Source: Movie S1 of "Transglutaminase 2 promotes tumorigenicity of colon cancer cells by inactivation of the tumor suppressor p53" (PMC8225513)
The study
The authors deplete TGM2 in human colorectal cancer lines with lentiviral shRNAs or CRISPR/Cas9, and follow cell growth, cell fate and signalling, including by time-lapse tracking of single cells in culture.

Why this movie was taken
It follows p53 activity in individual living cells after TGM2 knockdown. The cells are HCT-116 with wild-type p53, carrying a lentiviral p53 reporter, and transduced with the shRNA shTGM2-1. Three panels show the same field: 0, phase contrast; 1, tdTOMATO (red), which marks expression of the shTGM2-1 vector; 2, destabilized GFP (green, about 2-hour half-life), driven by p53 response elements and so reporting p53 transcriptional activity. Numbered yellow circles mark tracked cells. Images are stated to be 3 min apart; the printed clock (read as day - h:min:s) runs from 0 to 2 - 17:21:26, about 65 h. No scale bar is shown.

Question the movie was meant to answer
Does p53 reporter activity change in single cells given the TGM2 shRNA, if so when, and what becomes of those cells?

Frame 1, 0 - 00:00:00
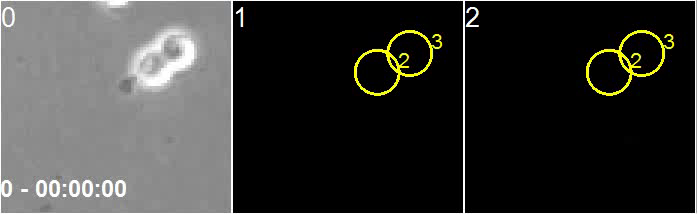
These are HCT-116 colorectal cancer cells, which keep wild-type p53. In unstressed cells, MDM2 ubiquitinates p53 and the proteasome destroys it, so its target genes stay near baseline. Stress that stabilises or activates p53 lets it bind its response elements and drive arrest genes such as p21 or death genes such as PUMA. Here those elements also drive GFP that decays with a half-life of about 2 hours, so brightness follows recent p53 transcription, delayed by protein synthesis and chromophore maturation. TGM2 crosslinks proteins and also binds GTP; other work has tied it to cell survival and to p53. The experiment asks whether losing it releases p53, and whether the cells then arrest, die or keep dividing.

Cells 2 and 3 are a tightly joined pair, rounded and phase-bright with little spreading. They are probably sisters soon after division, or neighbours not yet well attached after plating; one frame cannot decide. Neither shows detectable tdTOMATO, so vector expression has not yet built up, and TGM2 is probably still largely present, although the movie does not measure it. The p53 reporter is also dark, meaning activity below detection rather than proven absent. This pair therefore provides its own baseline.

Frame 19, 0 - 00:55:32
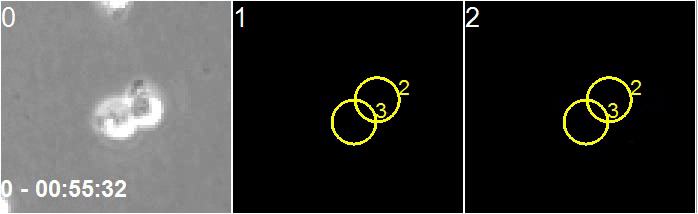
The pair holds to each other more firmly than to the dish. Over 55 minutes cells 2 and 3 swing and drift as a unit yet never separate: their shared axis turns to near vertical by 28 minutes, swings part of the way back by 37, then moves by roughly a right angle between 46 and 55. If the tracking labels are right, the pair has turned about half a circle. A dark particle lies beside cell 2 in most views, but not clearly at 46 minutes, so it supports the cell identities only weakly. Around 18 minutes the two overlap and cell 3 turns very bright, probably because it tipped or lifted partly off the substrate. HCT-116 cells express E-cadherin, a likely source of the cell–cell grip, while integrin contacts with the dish are probably still weak. Active crawling or fluid motion could each contribute to the turning.

Neither cell spreads lastingly. Daughters often begin flattening within an hour of division, so this leans slightly toward poor attachment, without excluding sisters. Neither cell fragments or shrinks.

Vector tdTOMATO and the p53 reporter both remain undetectable. A p53 response begun within this hour could still be hidden by the time GFP needs to be made and mature.

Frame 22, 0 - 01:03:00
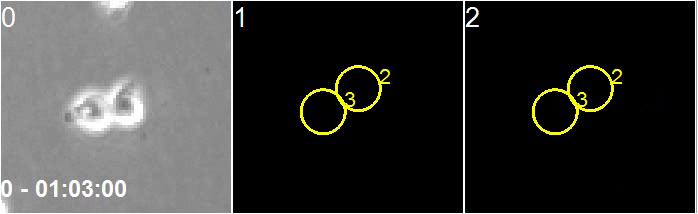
Cells 2 and 3 remain attached to each other but loosen from a compact, overlapping arrangement into a side-by-side pair, shifting together across the dish within about 7 minutes. Their centres move somewhat apart, and darker interiors now show inside the bright rims. This fits both cells settling onto the substrate and beginning to flatten, perhaps as integrin contacts form and actin pushes the edges outward. A tilt of the still-rounded pair could look similar, so lasting spreading is not yet established.

A dark spot now sits at cell 3's outer edge, while cell 2 keeps a dark streak near its top. The spot may be a small protrusion or a particle, so the particle used earlier to support the cell identities is no longer a secure marker.

Vector tdTOMATO and the p53 reporter stay undetectable in both cells. The shape change therefore comes without a measurable p53 response and probably reflects ordinary adhesion dynamics.

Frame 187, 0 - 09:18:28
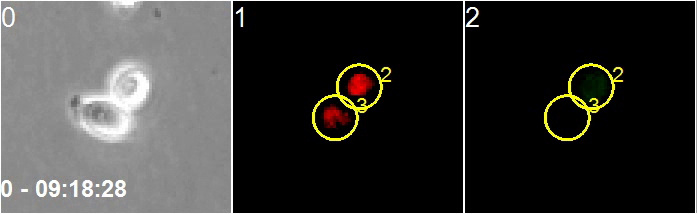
Both cells switch on the shTGM2-1 vector, and cell 2 then shows a first, faint p53 reporter signal. Vector tdTOMATO is undetectable at 3:46, appears in both cells in the 5:06 exposure and climbs to strong levels by 9:18. This near-synchronous rise suits recent transduction, with reverse transcription and integration preceding expression, or sisters inheriting one provirus.

p53-driven GFP appears only in cell 2, barely above background at 8:06 and clearer by 9:00, roughly 3 h after tdTOMATO became visible; fluorescence is refreshed about hourly, which limits the precision. Cell 3 starts with slightly more tdTOMATO, is level with cell 2 near 7 h and holds about 60% of cell 2's total by 9:00, yet its GFP stays at background. That argues against simple bleed-through and suggests that the cells' vector dose, p53 thresholds or stress differ. Existing TGM2 must decay before knockdown bites, so partial depletion, a response to transduction or spontaneous p53 activity could each explain this dim signal.

The cells had separated by 1:49 and met again by 4:58, so their early grip on each other was temporary. Cell 3 has since elongated and spread, while cell 2 stays rounder; neither divides or fragments.

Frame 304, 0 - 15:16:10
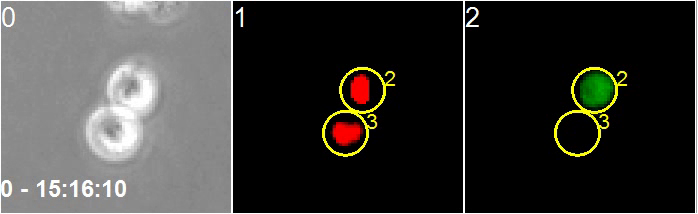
Cell 2 now sustains a p53 response. Its GFP climbs at every hourly exposure from barely visible to clearly bright. Because this GFP halves in about 2 hours, six hours of gain requires continued synthesis that outpaces decay, so a single brief burst of p53 activity is unlikely, although smaller pulses could be smoothed out.

Cell 3 stays dark for p53 reporter. Its tdTOMATO reaches by about 11–12 h the levels at which cell 2 was already making GFP, and some three to four hours later it still shows none, so vector dose alone explains the difference poorly. Cell 3 may have more residual TGM2 or a higher p53 threshold, or its reporter may be missing or silent.

Cell 3's spreading reverses: it shortens from about 12 h, is round by 13 h and stays so past 14–15 h. Weaker adhesion is more likely than mitotic entry, since a normal mitosis would usually finish within this time. Cell 2 stays rounded and intact despite its rising p53 activity, and neither cell divides or fragments.

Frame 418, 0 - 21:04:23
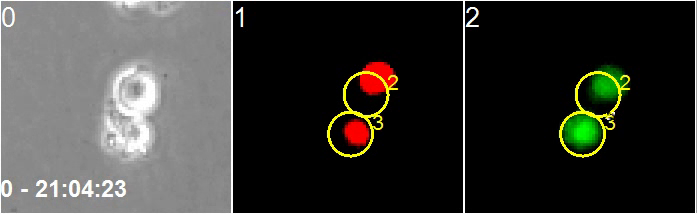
Cell 3 now mounts its own p53 response and then appears to start dying. Its p53 reporter is barely visible at 16:10 and much stronger by 18:07, gaining GFP about four times faster than cell 2 did. This shows the reporter works, ruling out my earlier suggestion that it was missing or silent; cell 3 simply responded about 8 h after cell 2.

Cell 3 spreads briefly again, then between about 18:44 and 19:20 shrinks by roughly a third in outline. It turns granular by 19:56 and breaks into irregular lobes by 20:31. That sequence suggests apoptotic volume loss followed by blebbing, in which caspases typically activate ROCK1 and actomyosin contracts. p53 activity precedes the shrinkage by about 3 h and the lobes by about 4 h, consistent with PUMA-type signalling but not proof of cause. GFP brightens sharply in the 19:10 exposure, as the cell shrinks. Concentration adds to this, but total GFP nearly doubles while its area falls only slightly, so synthesis probably continued until death began.

Cell 2 stays round and intact with sustained p53 activity and stronger tdTOMATO, so response duration alone does not set when a cell dies. Its later fluorescence is offset from its phase image because fluorescence is taken only about hourly, so the emptier circle does not mean lost expression.

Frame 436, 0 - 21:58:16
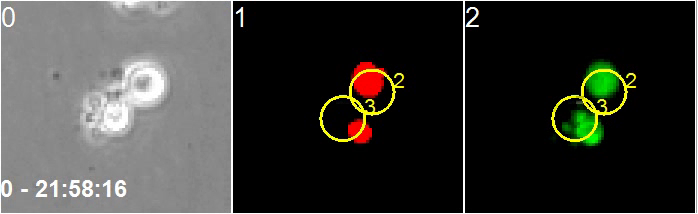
Cell 3 continues to come apart in a way that strongly supports apoptosis. Its lobes bulge, shift and trail from the shrunken main body over the hour, on the side away from cell 2. Caspase-cut ROCK1 probably drives this through actomyosin contraction, although caspases are not measured here.

By 21:12, p53-driven GFP in cell 3 has broken from one smooth mass into clumps with faint outlying specks, while its tdTOMATO area is smaller. Cytoplasm has therefore been parcelled into fragments, and the retained fluorescence argues against wholesale membrane rupture by then. GFP in these fragments is probably protein made earlier and need not mean ongoing p53 transcription.

Both fluorescence patterns then stay essentially fixed while the phase image changes, so they are probably one exposure repeated; the empty circle for cell 3 is not lost signal.

Cell 2 remains round and intact beside its dying neighbour, with p53 reporter still on, so it has so far survived the longer response.

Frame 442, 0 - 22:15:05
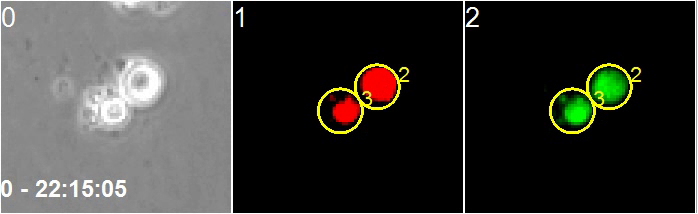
Cell 3 remains in apoptosis without bursting wholesale. A fresh fluorescence exposure, now aligned with the phase image, shows tdTOMATO and p53-driven GFP still concentrated in its shrunken main body, with only faint signal in the surrounding lobes. This supports my view that the preceding fluorescence images were one exposure repeated. The main body's membrane therefore still holds protein in, as expected before secondary necrosis.

GFP there stays bright about an hour after the 21:12 exposure. Continued p53 transcription is one explanation, but shrinkage could concentrate older GFP, and caspases are known to cleave proteasome subunits, which would slow its decay.

A pale round body appears beyond the lobes, without detectable fluorescence. It may be a detached bleb or passing debris; its release is not seen.

Cell 2 stays round and intact, with strong tdTOMATO and similar GFP. Its p53-driven synthesis probably now roughly balances GFP loss, with no visible sign of death.

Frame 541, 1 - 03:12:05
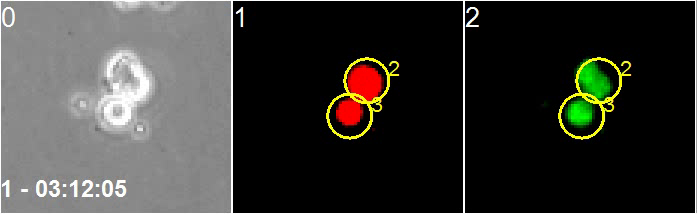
Cell 3 finishes its visible apoptotic breakdown. Its lobes draw in during the hour after 22:30, and by about 23:36 they are gone, leaving a small, smooth, rounded body with separate vesicles nearby. Two of these vesicles coincide with faint reporter specks, one mainly of GFP and one including tdTOMATO, so they are probably apoptotic bodies. The main body still holds strong tdTOMATO, so secondary necrosis has not visibly emptied it. About four-fifths of its p53-driven GFP remains after five hours, when ordinary 2-hour turnover without synthesis would leave under a fifth, so degradation has slowed or some synthesis continues.

Cell 2 now becomes unstable. It shrinks to 23:18 and by 23:36 has a small, uneven outline with a dark, granular interior. Its p53 reporter looks brighter by midnight, but total GFP barely changes while the labelled area falls by about a quarter, so this is mostly the same GFP packed into a smaller cell rather than a stronger p53 response. Its outline bulges irregularly near 0:49, rounds again by 1:24, then deforms into a lopsided, hollow-looking shape by 3:12, where GFP is uneven and dimmer, perhaps because cytoplasm is redistributed. Early apoptosis, with volume loss and then cortical blebbing, is likely; attempted spreading remains possible because cell 2 has not fragmented.

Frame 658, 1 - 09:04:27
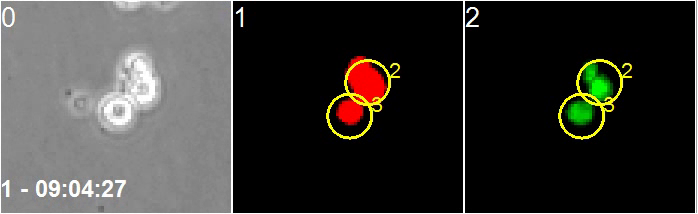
Cell 2 now breaks into lobes in a way that makes apoptosis the best reading and attempted spreading, which I left open, unlikely. Its hollow outline turns coarsely granular by about 5–6 h on this second day, then draws together into a cluster of bright, unequal lobes by 9:04. p53-driven GFP changes from one uneven mass into a bright compact body joined to a dimmer, narrower lobe by the 8:18 exposure, so its cytoplasm is being partitioned while still continuous. The brighter part probably reflects condensation and need not mean more p53 transcription. tdTOMATO remains strong and reaches into the outer lobe in the 6:12 exposure, arguing against wholesale rupture.

Cell 2 turns granular roughly 21 h after its first p53 signal, versus about 4 h in cell 3, and breaks down more slowly. p53 activity thus precedes death in both, with very different delays.

Cell 3 stays a small, smooth remnant. It keeps about 60% of its GFP some 11 h after the 22:15 exposure, whereas normal turnover without synthesis would leave about 2%, which favours slowed degradation over continuing p53-driven synthesis in a dead cell.

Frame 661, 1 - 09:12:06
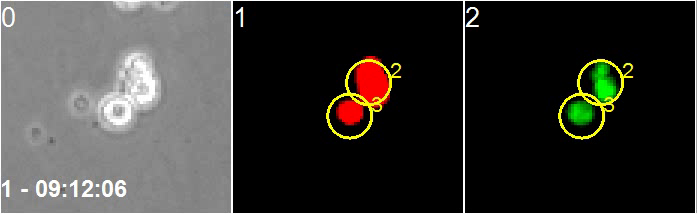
Cell 2 remains in the lobed stage of apoptosis, with little change in its outline over these 8 minutes. Its tdTOMATO and p53-driven GFP now line up with the upper and lower lobes seen in phase. The apparent shift is a fresh fluorescence exposure catching up with movement over the past hour.

In this update, tdTOMATO still fills both lobes, while GFP stays brightest in the lower one and dimmer but continuous with it above, so the lobes probably still share cytoplasm. Retained protein argues against secondary necrosis, and GFP brightness in a dying cell says little about current p53 transcription.

Cell 3's remnant is unchanged. Pale, non-fluorescent bodies lie beyond it, one newly in view; they could be apoptotic bodies or drifting debris, since neither cell is seen releasing them.

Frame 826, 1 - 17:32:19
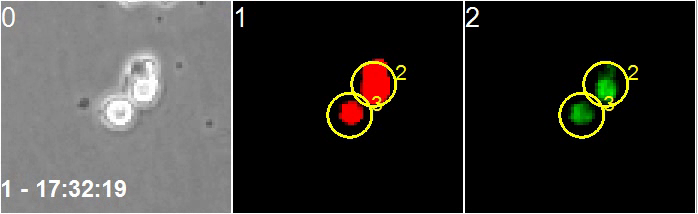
Cell 2 completes its slow apoptotic breakdown, its lobes settling into one compact, rounded body joined to a hollow-looking blister. The granular cluster sorts itself out by about 13–15 h, then barely changes, which suggests that blebbing has stopped, probably because ATP for actomyosin contraction has run down. The blister may be a swollen, fluid-filled bleb.

p53-driven GFP fades gradually in both remnants and is much reduced in cell 2's blister. Live GFP with a 2-hour half-life would fall to about 6% over these eight hours without new synthesis, yet each cell keeps about 60%. Dying cells therefore probably lose GFP slowly. Residual proteolysis, slow leakage or bleaching could all contribute, and the fading does not report p53 switching off.

tdTOMATO stays strong in both cells, although its area shrinks slightly. This argues against wholesale rupture, but display saturation could hide partial loss. Neither cell recovers or divides.

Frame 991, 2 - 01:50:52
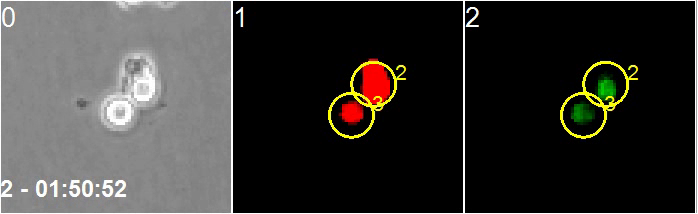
Both cells are now apoptotic remnants in slow decay. Over eight hours neither blebs anew, spreads nor divides, and the two bodies stay in contact. In tissue, neighbours or macrophages would normally engulf such remains, but no cell reaches them here.

p53-driven GFP keeps fading gradually, more clearly in cell 3 than in cell 2's main body, and drops to nearly undetectable in cell 2's blister by about 22–23 h. Both main bodies still glow after roughly four nominal half-lives, supporting slow GFP loss from dying cells rather than live turnover. The dimming therefore says nothing about p53 activity.

tdTOMATO still fills cell 2's blister, so the blister probably has not burst. The blister may simply hold too little GFP to detect, or GFP may be lost selectively, since it carries a degradation signal and is smaller than tdTOMATO, which could let it leak sooner. Saturated tdTOMATO display could also hide a parallel decline. Cell 2's blister looks a little darker and more granular, perhaps as its contents degrade.

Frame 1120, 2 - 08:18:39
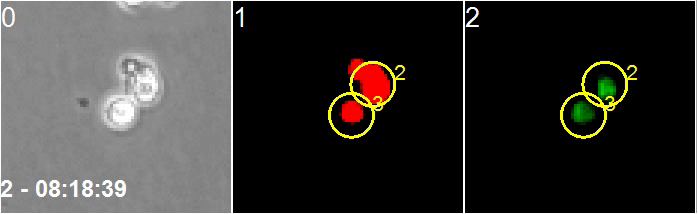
Cell 2's remnant reorganises slowly, and cell 3's remnant changes suddenly at the end. A small outgrowth on cell 2's blister, on the side away from cell 3, shows only patchy tdTOMATO from 2:26, extends as a dim-centred arc in the 5:26 exposure and becomes a solidly labelled knob from 6:20. Phase shows the blister's dark, granular end shifting the same way and becoming more distinct. In a long-dead cell this is probably passive: weakened membrane and cortex let contents move into a side vesicle, although residual contraction or tilting could contribute. The knob does not visibly detach, so it is not yet a separate apoptotic body. Its retained tdTOMATO argues against wholesale rupture.

Both proteins step up together in both cells at 2:26, which points to imaging rather than new p53 transcription. From there p53-driven GFP falls by about 28% in cell 2 and 13% in cell 3 over five hours, so the slow fading continues, far slower than live turnover.

Between about 8:09 and 8:18 cell 3's dark-centred ring turns into a uniformly bright disc in one step, while a neighbouring cell group does not change and cell 2 does not brighten in the same way. Focus is therefore an unlikely cause; a sudden change in cell 3's density, perhaps as its membrane gives way, fits better. The last exposure, from 7:23, predates this and cannot show whether protein was lost. Neither cell recovers.

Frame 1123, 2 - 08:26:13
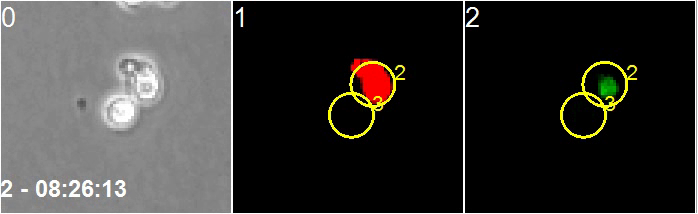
Cell 3's remnant has probably lost its membrane barrier and entered secondary necrosis. Its tdTOMATO and p53-driven GFP are both gone in this fresh exposure. Cell 2 beside it keeps both signals, so a failed exposure is unlikely. Proteolysis or bleaching should not remove two different proteins together so abruptly after many hours of persistence, whereas a large membrane breach would let both diffuse out. In other dying cells, NINJ1 promotes the membrane failure of secondary necrosis (PMC10657445); it is not measured here. The previous exposure was at 7:23, so fluorescence alone allows up to an hour for the loss. Cell 3's abrupt turn to a uniformly bright disc in phase, between about 8:09 and 8:18, probably marks the rupture itself.

Cell 3's body stays compact and bright in phase and does not collapse, so some dense material, perhaps condensed chromatin and cytoskeleton, remains after the soluble protein has gone. The loss of GFP reports leakage, not p53 switching off.

Cell 2's main body and tdTOMATO-filled outgrowth remain labelled, so its membrane still appears largely intact.

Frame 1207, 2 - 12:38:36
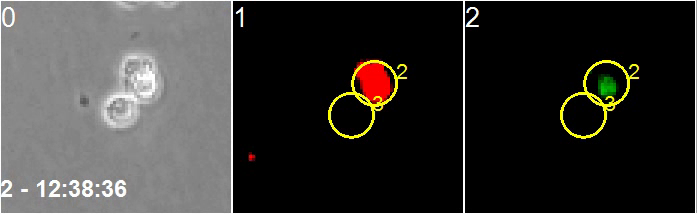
Cell 3's remnant stays empty of both reporter proteins for four more hours, which supports secondary necrosis over a missed exposure. Its body now also loses phase brightness, from a bright mass at 9:12 to a ring around a darker, grainy interior by 11:54–12:38. Water entry and continued loss of cytoplasmic material would probably produce this, leaving condensed residue inside. Focus may contribute, but cell 2's main body stays brighter.

Cell 2's tdTOMATO-filled outgrowth gradually shortens and largely merges with the blister by the 12:20 exposure, as the remnant becomes rounder in phase. Passive relaxation of a still-connected vesicle is likely, although tilting could look similar; the outgrowth is not seen pinching off. The main body keeps strong tdTOMATO and nearly all of its p53-driven GFP through about two nominal GFP half-lives, so its membrane still holds protein and degradation remains slow.

A tdTOMATO speck appears away from the cells in the 12:20 exposure, probably drifting debris or an apoptotic body of unknown origin.

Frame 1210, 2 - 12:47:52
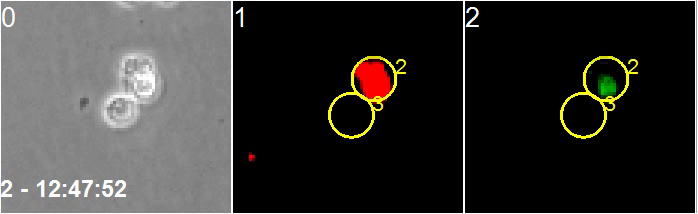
Neither remnant visibly changes over these 9 minutes. The fluorescence shown is still the 12:20 exposure, so it adds nothing new about protein retention: cell 2 holds strong tdTOMATO across its main body and blister, with p53-driven GFP confined mostly to the main body, and its membrane appeared intact at that time. The faint tdTOMATO corner left by the outgrowth seems to vanish only because cell 2's tracking circle has been redrawn across it, so no further merging of the side vesicle can be read here.

Cell 3 remains a ring around grainy residue with neither reporter, as expected after secondary necrosis.

The distant tdTOMATO speck is likewise the same exposure shown again, so its unchanged place does not tell whether it drifts or has settled. Its cell of origin remains unknown.

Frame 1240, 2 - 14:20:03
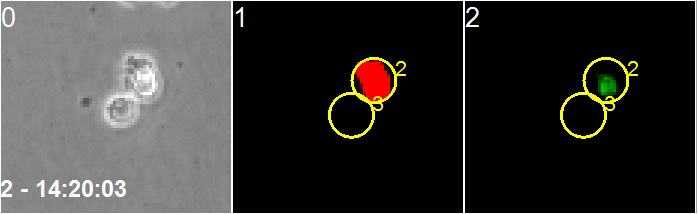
Both remnants stay at the same stage over these 92 minutes. In the one new exposure, at 13:23, cell 2 keeps strong tdTOMATO through its main body and blister, with p53-driven GFP still held mainly in the compact body, so its membrane continues to retain soluble protein some five hours after cell 3 lost both reporters. The interval is shorter than one nominal GFP half-life, so the nearly steady GFP adds little about turnover and nothing about current p53 activity. Dark, grainy material stands out somewhat more at the blister's far end, perhaps because its contents are condensing or settling, although focus could produce the same change.

Cell 3 remains a ring around grainy residue without either reporter, and no signal returns, as expected after a lasting loss of its membrane barrier.

The distant tdTOMATO speck is gone in the 13:23 exposure. It was caught in only one exposure, so it was probably passing debris, or a fragment that ruptured and lost its protein.

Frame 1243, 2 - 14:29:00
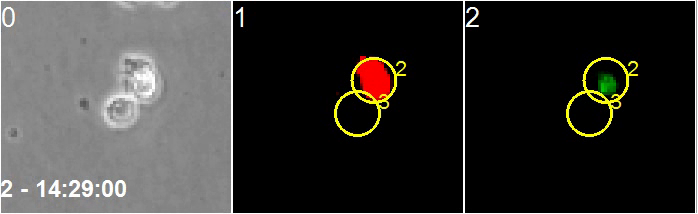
Neither remnant changes stage over these 9 minutes. A fresh exposure shows that cell 2 still holds strong tdTOMATO through its main body and blister, and p53-driven GFP stays in the compact body, so its membrane continues to retain soluble protein. A small tdTOMATO-filled corner shows at the blister's far end, near where the side vesicle had been, with little matching change in the phase outline. This edge probably shifts slightly as the remnant tilts, or as thin, dimly filled membrane crosses the display threshold. In a long-dead cell, renewed active blebbing is unlikely.

Cell 3 remains a ring around grainy residue without either reporter. Its tracking circle has shifted while its body has not, so the tdTOMATO now at the circle's edge belongs to cell 2. A barely detectable tdTOMATO speck beside cell 3 could be a small apoptotic fragment or noise, and does not indicate returning expression.

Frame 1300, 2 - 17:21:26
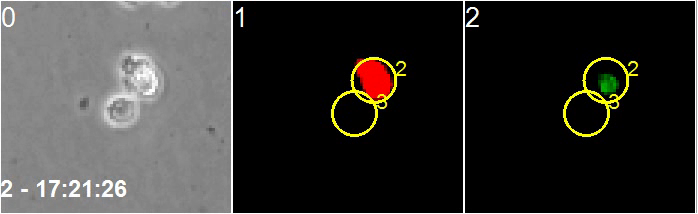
Neither remnant changes stage in these last three hours. Cell 2's main body and blister still hold strong tdTOMATO, and p53-driven GFP falls by less than a tenth over the two hours separating the exposures, although live turnover without synthesis would have removed half. Degradation therefore remains slow and the membrane largely intact. The small tdTOMATO corner dims slightly, within its earlier fluctuations. Cell 3 stays empty of both reporters. It lost them roughly 36 h after fragmenting, and cell 2 has been breaking down for a similar time, so cell 2's remnant need not be the more durable one.

Across the movie, both cells express the shTGM2-1 vector, then activate p53 about 3 h (cell 2) or 11 h (cell 3) after tdTOMATO first appears, and die by apparent apoptosis without dividing. This order fits TGM2 loss releasing p53 to promote death. However, two cells without a control shRNA, TGM2 measurement or p53-null comparison cannot prove that TGM2 loss activated p53, or that p53 killed them. Cell 2's response also starts so soon after tdTOMATO that transduction stress remains an alternative.

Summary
In unstressed cells, MDM2 drives p53 destruction. Stress releases p53 to switch on arrest or death genes and, here, a short-lived GFP. In renal carcinoma lines, TGM2 competes with MDM2 (HDM2) for p53 and sends it to autophagic degradation (PMC4823929), so losing TGM2 could release p53. The two HCT-116 cells began rounded, poorly spread and without either signal. Vector tdTOMATO appeared by 5:06 and strengthened afterwards. Cell 2 showed p53-driven GFP by 8:06, and its continued rise to 15:16 required ongoing synthesis. Cell 3 followed at about 16:10, brightened faster, shrank by about 19:10 and broke into lobes by 20:31, probably by apoptotic blebbing. Cell 2 survived longer, shrinking and turning uneven at about 23.5 h, granular by 29–30 h and lobed by 33 h. Neither cell divided. Their remnants kept tdTOMATO and slowly fading GFP for many hours, so late GFP no longer reports p53 activity. Cell 3 changed abruptly in phase at about 56.2 h and had lost both proteins by 56.4 h, probably through membrane rupture (secondary necrosis), whereas cell 2's remnant still retained both at 65 h.

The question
The movie answers partly. p53 reporter activity clearly rises after vector expression: it is absent at 0:00, begins by 8:06 in cell 2 and 16:10 in cell 3, and is bright in both at 21:04. That is about 3 and 11 h after tdTOMATO appears, with fluorescence refreshed only about hourly. Both cells then die with apoptotic morphology, cell 3 from about 19 to 21 h and cell 2 between 23.5 and 33 h (lobed at 1 - 09:12:06). The final frames show no recovery or division. Cause remains unproven: two cells, with no control shRNA, TGM2 or caspase measurement, or p53-null comparison, cannot show that TGM2 loss activated p53 or that p53 killed them.

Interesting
1. The neighbours differ in timing: cell 3 activates p53 about 8 h later yet dies first, shrinking about 3 h after its signal versus about 15 h in cell 2. Before it shrank, cell 3 gained GFP about four times faster. Death may depend on the rate of p53 rise or on apoptotic priming. The timing is fairly certain, the explanation speculative. Track many cells with p53, TGM2 and caspase reporters, and compare sisters.

2. GFP outlasts its nominal half-life in remnants (about 60% left after eight hours, where live turnover would leave 6%), then disappears together with tdTOMATO in cell 3. Degradation probably slows at death, and rupture comes some 36 h after fragmentation. I am moderately confident. Add a membrane-impermeant dye and a proteasome activity probe, and test NINJ1 loss.

3. Both cells spread poorly before either signal is detectable, and cell 3's later spreading reverses. Weak adhesion or transduction stress could contribute to p53 activation or death, particularly as cell 2 responds within about 3 h of visible tdTOMATO. This is a tentative idea; the poor spreading is clear. Compare control shRNA, firmly attached cells on fibronectin, inducible knockdown and shRNA-resistant TGM2 rescue.

